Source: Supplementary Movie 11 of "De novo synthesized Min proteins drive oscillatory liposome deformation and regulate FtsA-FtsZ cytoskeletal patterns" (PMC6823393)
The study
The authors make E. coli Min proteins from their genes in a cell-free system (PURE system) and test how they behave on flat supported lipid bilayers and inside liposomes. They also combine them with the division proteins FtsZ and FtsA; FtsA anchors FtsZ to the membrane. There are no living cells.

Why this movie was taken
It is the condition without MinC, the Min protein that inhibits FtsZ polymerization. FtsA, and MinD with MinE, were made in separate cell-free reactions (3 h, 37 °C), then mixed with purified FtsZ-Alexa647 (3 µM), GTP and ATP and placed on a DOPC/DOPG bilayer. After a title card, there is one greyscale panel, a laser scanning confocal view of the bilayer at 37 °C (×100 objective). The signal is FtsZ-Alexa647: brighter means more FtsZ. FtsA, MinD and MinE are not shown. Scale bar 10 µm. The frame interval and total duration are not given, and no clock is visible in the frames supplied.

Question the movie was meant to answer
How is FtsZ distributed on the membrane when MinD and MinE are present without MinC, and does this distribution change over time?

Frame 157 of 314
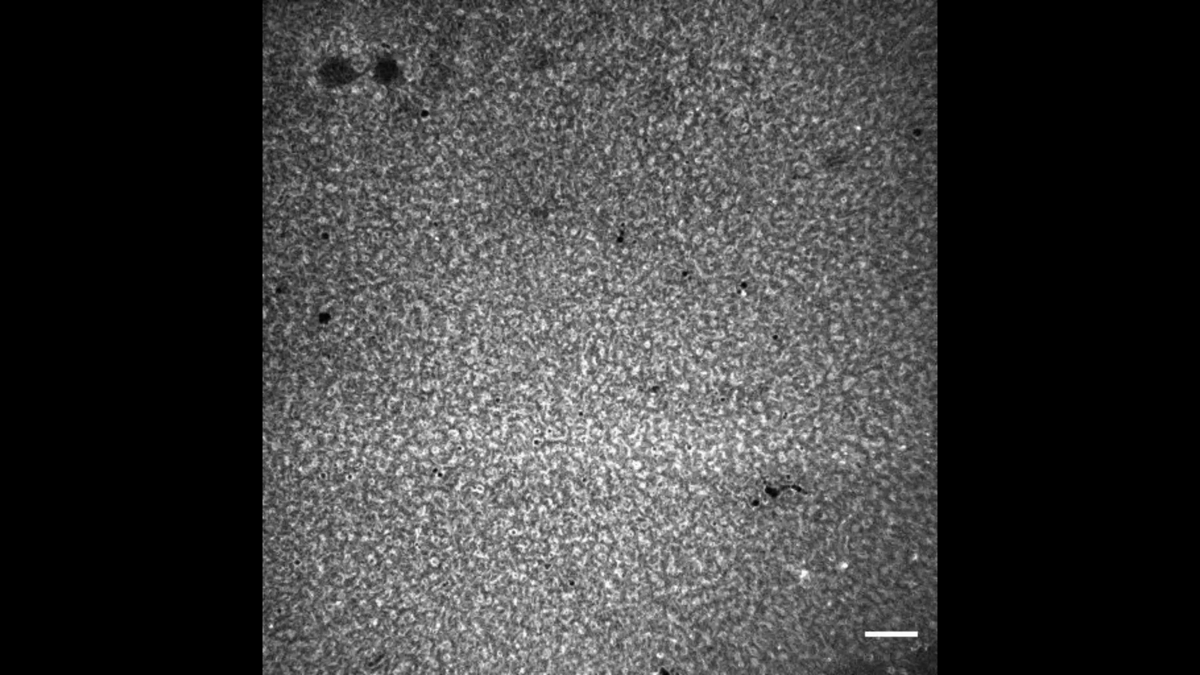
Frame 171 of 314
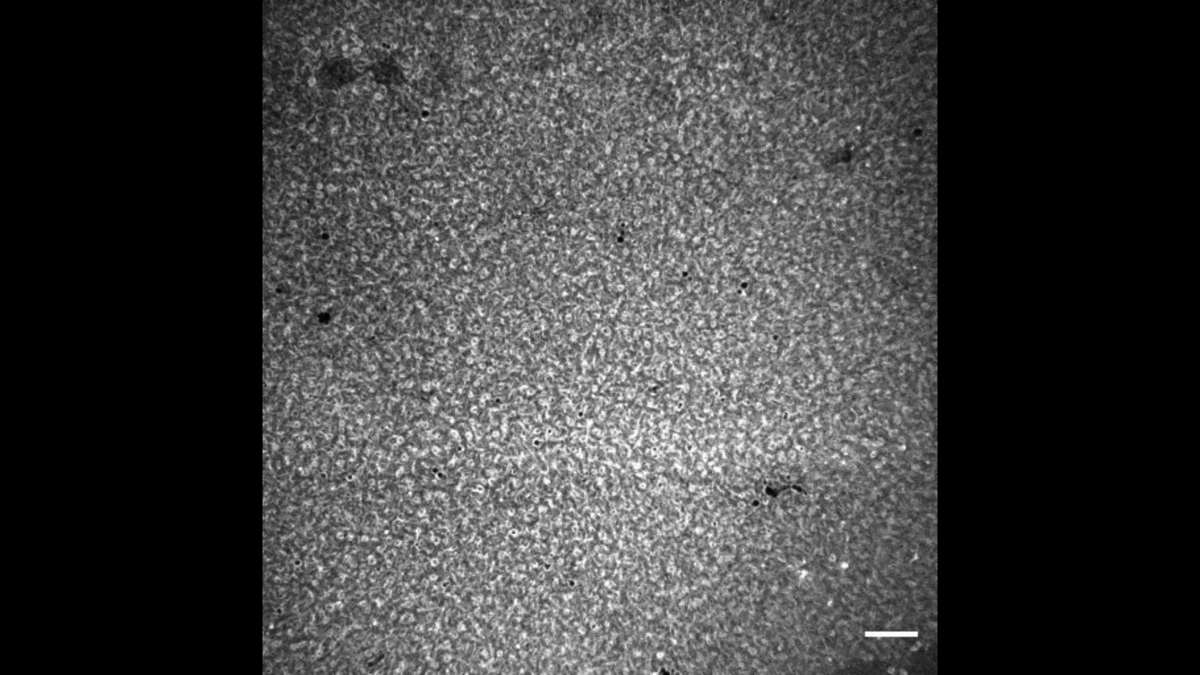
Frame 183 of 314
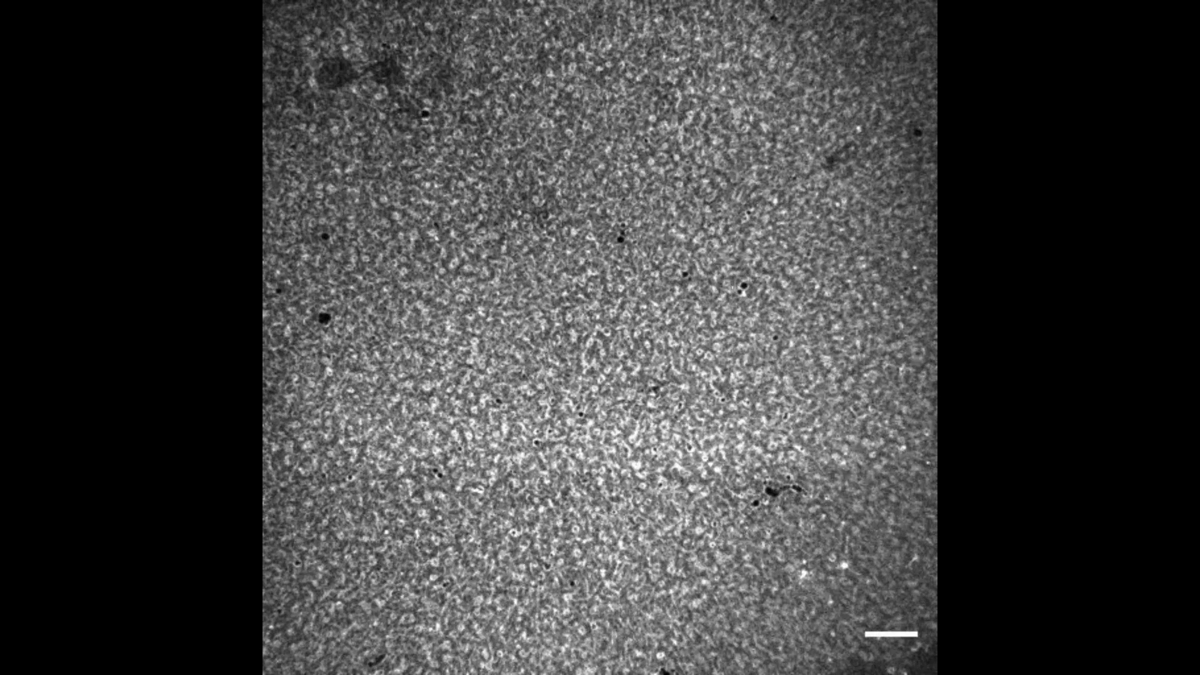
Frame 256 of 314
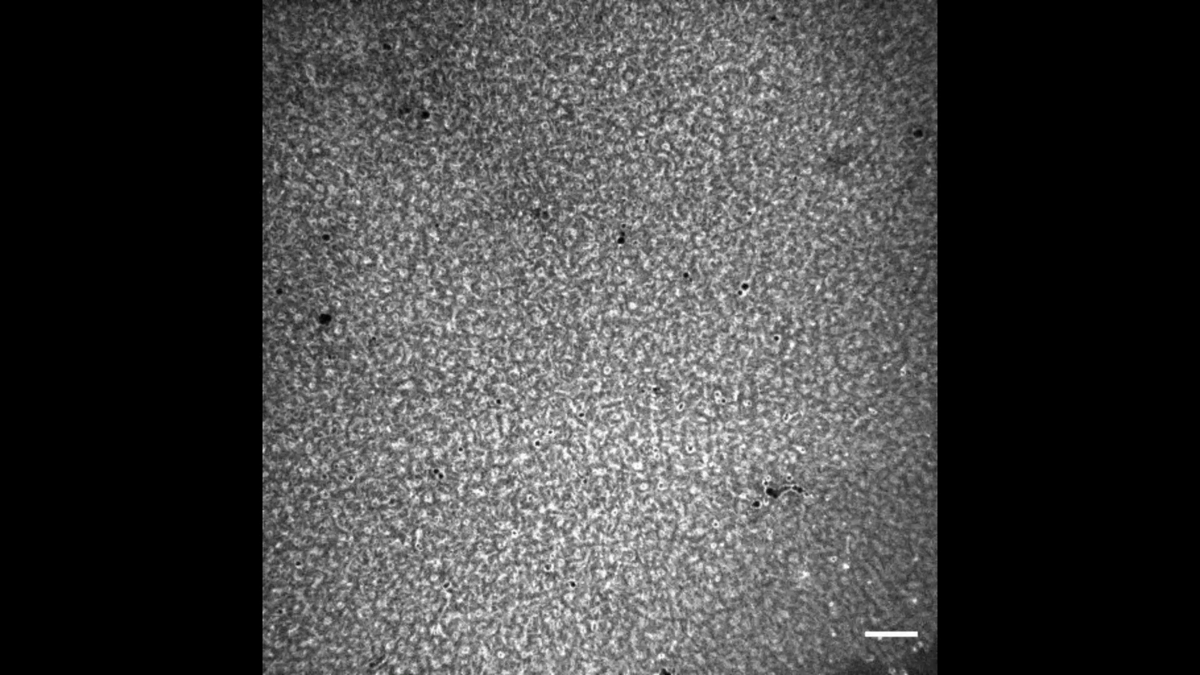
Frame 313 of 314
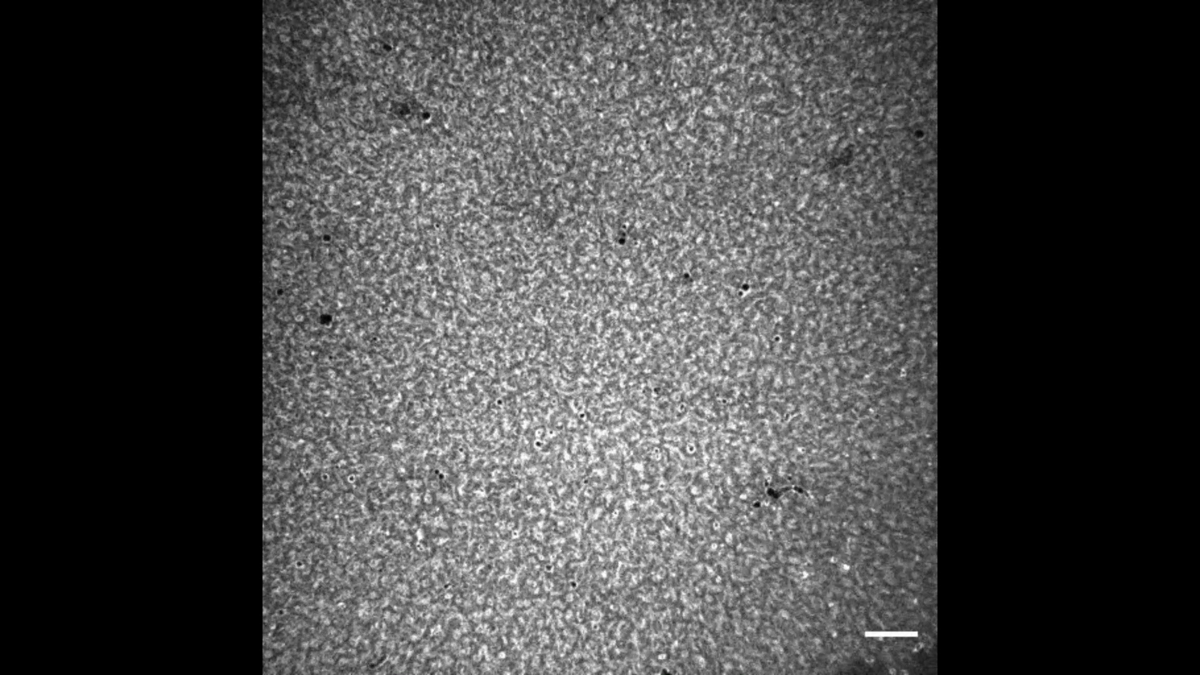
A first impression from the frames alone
The wave removes mostly the faint FtsZ between bundles and spares the bundles. Seen: mean signal drops in troughs while rings and bundles keep most of their contrast. Inference: two membrane pools respond differently. Short filaments held by few FtsA molecules may be displaced by MinD, while bundles held by many anchors stay by avidity. If so, a MinD wave could act as a quality filter that favours multiply anchored bundles. FtsZ in solution just above the membrane could also contribute to the faint pool.

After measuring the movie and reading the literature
Bundles dim less and later than gaps
In one movie, each passing trough takes a larger fraction of the faint FtsZ between bundles than of the bundles, but the bundles are not untouched: their extra brightness also falls and recovers, by about two thirds as much as the mean and roughly one sixth of a cycle later.

FtsZ held on a membrane by FtsA forms small rings and bundles with fainter signal between them. Here MinD and MinE are present without MinC, and a spiral wave of dimmer FtsZ turns through the field about every 25 distinct frames. The first reader proposed that the wave removes mostly the faint FtsZ and spares the bundles.

The cause cannot be tested here: no Min protein or FtsA is imaged, and there is one field of one sample. The claims below concern this field only.

The fractional part holds. Gaps lose the larger fraction in 145 of 149 blocks, 1.19 against 0.79 of the mean change. In grey levels, however, bundles lose slightly more than gaps in 116 of 149 blocks. The wave looks like a sheet of FtsZ thinned everywhere, with bundles standing on top.

The bundles are not untouched. Their brightness above the gaps swings by 0.64 of the mean's fractional swing and lags the mean in 149 of 149 blocks, and by 60-69 degrees in each of four successive cycles. The blocks share one wave, so the four cycles are the fairer count; scatter between blocks is large. The same masks on synthetic waves gave no swing for a wave that leaves bundles alone and no lag for one that takes an equal fraction. Re-encoding did not create a lag. The MinC movie behaves differently but is noisy.

Large holes in the layer are nearly black and did not follow the dimming around them, which argues against FtsZ in solution, but for half a cycle only, and they could be objects that exclude solution.

My inference is that MinDE lowers a mobile membrane pool and the bundles exchange subunits with it slowly. The delay, about 7-8 s with a period read roughly from Fig. 6e, is of the order of a published FtsZ residence time. Against it, the lag to the gap signal is 80-84 degrees at amplitude 0.5, and beyond 90 degrees in many blocks, which one-step exchange cannot give. Rearrangement within bundles, or avidity that slows loss, remains open; a filter that leaves bundles wholly unchanged does not fit.

The main claim is already in the source paper, which says bundles are less affected than short, transiently anchored filaments that MinD can outcompete. Fig. 6d,e and Supplementary Figs. 12 and 15 add no comparison of gaps with bundles. The nearest later paper argues from residence time. Only the size and delay of the bundle response are left as new.

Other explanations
1. Static bundles held by avidity plus an oscillating faint pool, the first reader's model (about 20% in strict form). For: fractional losses resemble the additive control. Against: bundle excess should then be flat, 0.05 in the control, but is 0.64. Avidity that slows loss remains compatible.

2. Structural rearrangement: bundles sharpen as gaps empty and blur as they refill (about 20%). For: lag near 80-84 deg to the gap signal; non-persistent texture leads the mean by 27 deg. Not excluded; needs labelled single molecules.

3. Solution or out-of-focus FtsZ supplies much of the oscillation (about 10%). For: near-uniform; small specks oscillate at 0.43-1.44 of their surroundings, though blur could do this. Against: large holes nearly black and not following, for half a cycle only, and they could be objects that exclude solution.

4. Display, focus or compression artefact (under 5%). Against: a monotonic display curve gives no lag; common-signal removal and re-encoding leave it unexplained.

5. Equal fractional loss everywhere (under 2%). Against: 145 of 149 blocks.

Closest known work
Nearest: PMC6823393 (source; opened). Same claim and mechanism in words; no fractional loss per class and no lag in what I read.
PMC9262947 (same group, 2022; opened). Low-amplitude anticorrelated FtsZ waves without MinC; proposes that more stable structures with longer residence are less redistributed; FtsA* weakens displacement and ZipA filaments are not fully displaced. No bundle-versus-gap timing in passages read.
PMC6158289 (opened). Thick FtsZ-YFP-MTS bundles hardly regulated by MinDE alone, not moved laterally; chimeric anchor.
PMC5979038 (opened). 11.5 s residence in rings, slower in dense bundles; no Min proteins.
Left as new: only the size and the delay of the bundle response.

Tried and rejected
Zero-lag contrast slope (0.37) suggested strong sparing; it understates the response because contrast lags. One-step exchange model: fits with the mean as reference, fails with the gap mask. Small specks as background: too small. Codec and field-common explanations of the lag: rejected. Per-block scatter is large: 40 of 149 blocks fall outside 30-90 deg and 23 of 149 have amplitude of 1 or more. Movie 10: some values undefined, clip 1 coherence 0.48 and clip 2 contrast amplitude 3.05 on a noisy image, so it is weak support only.

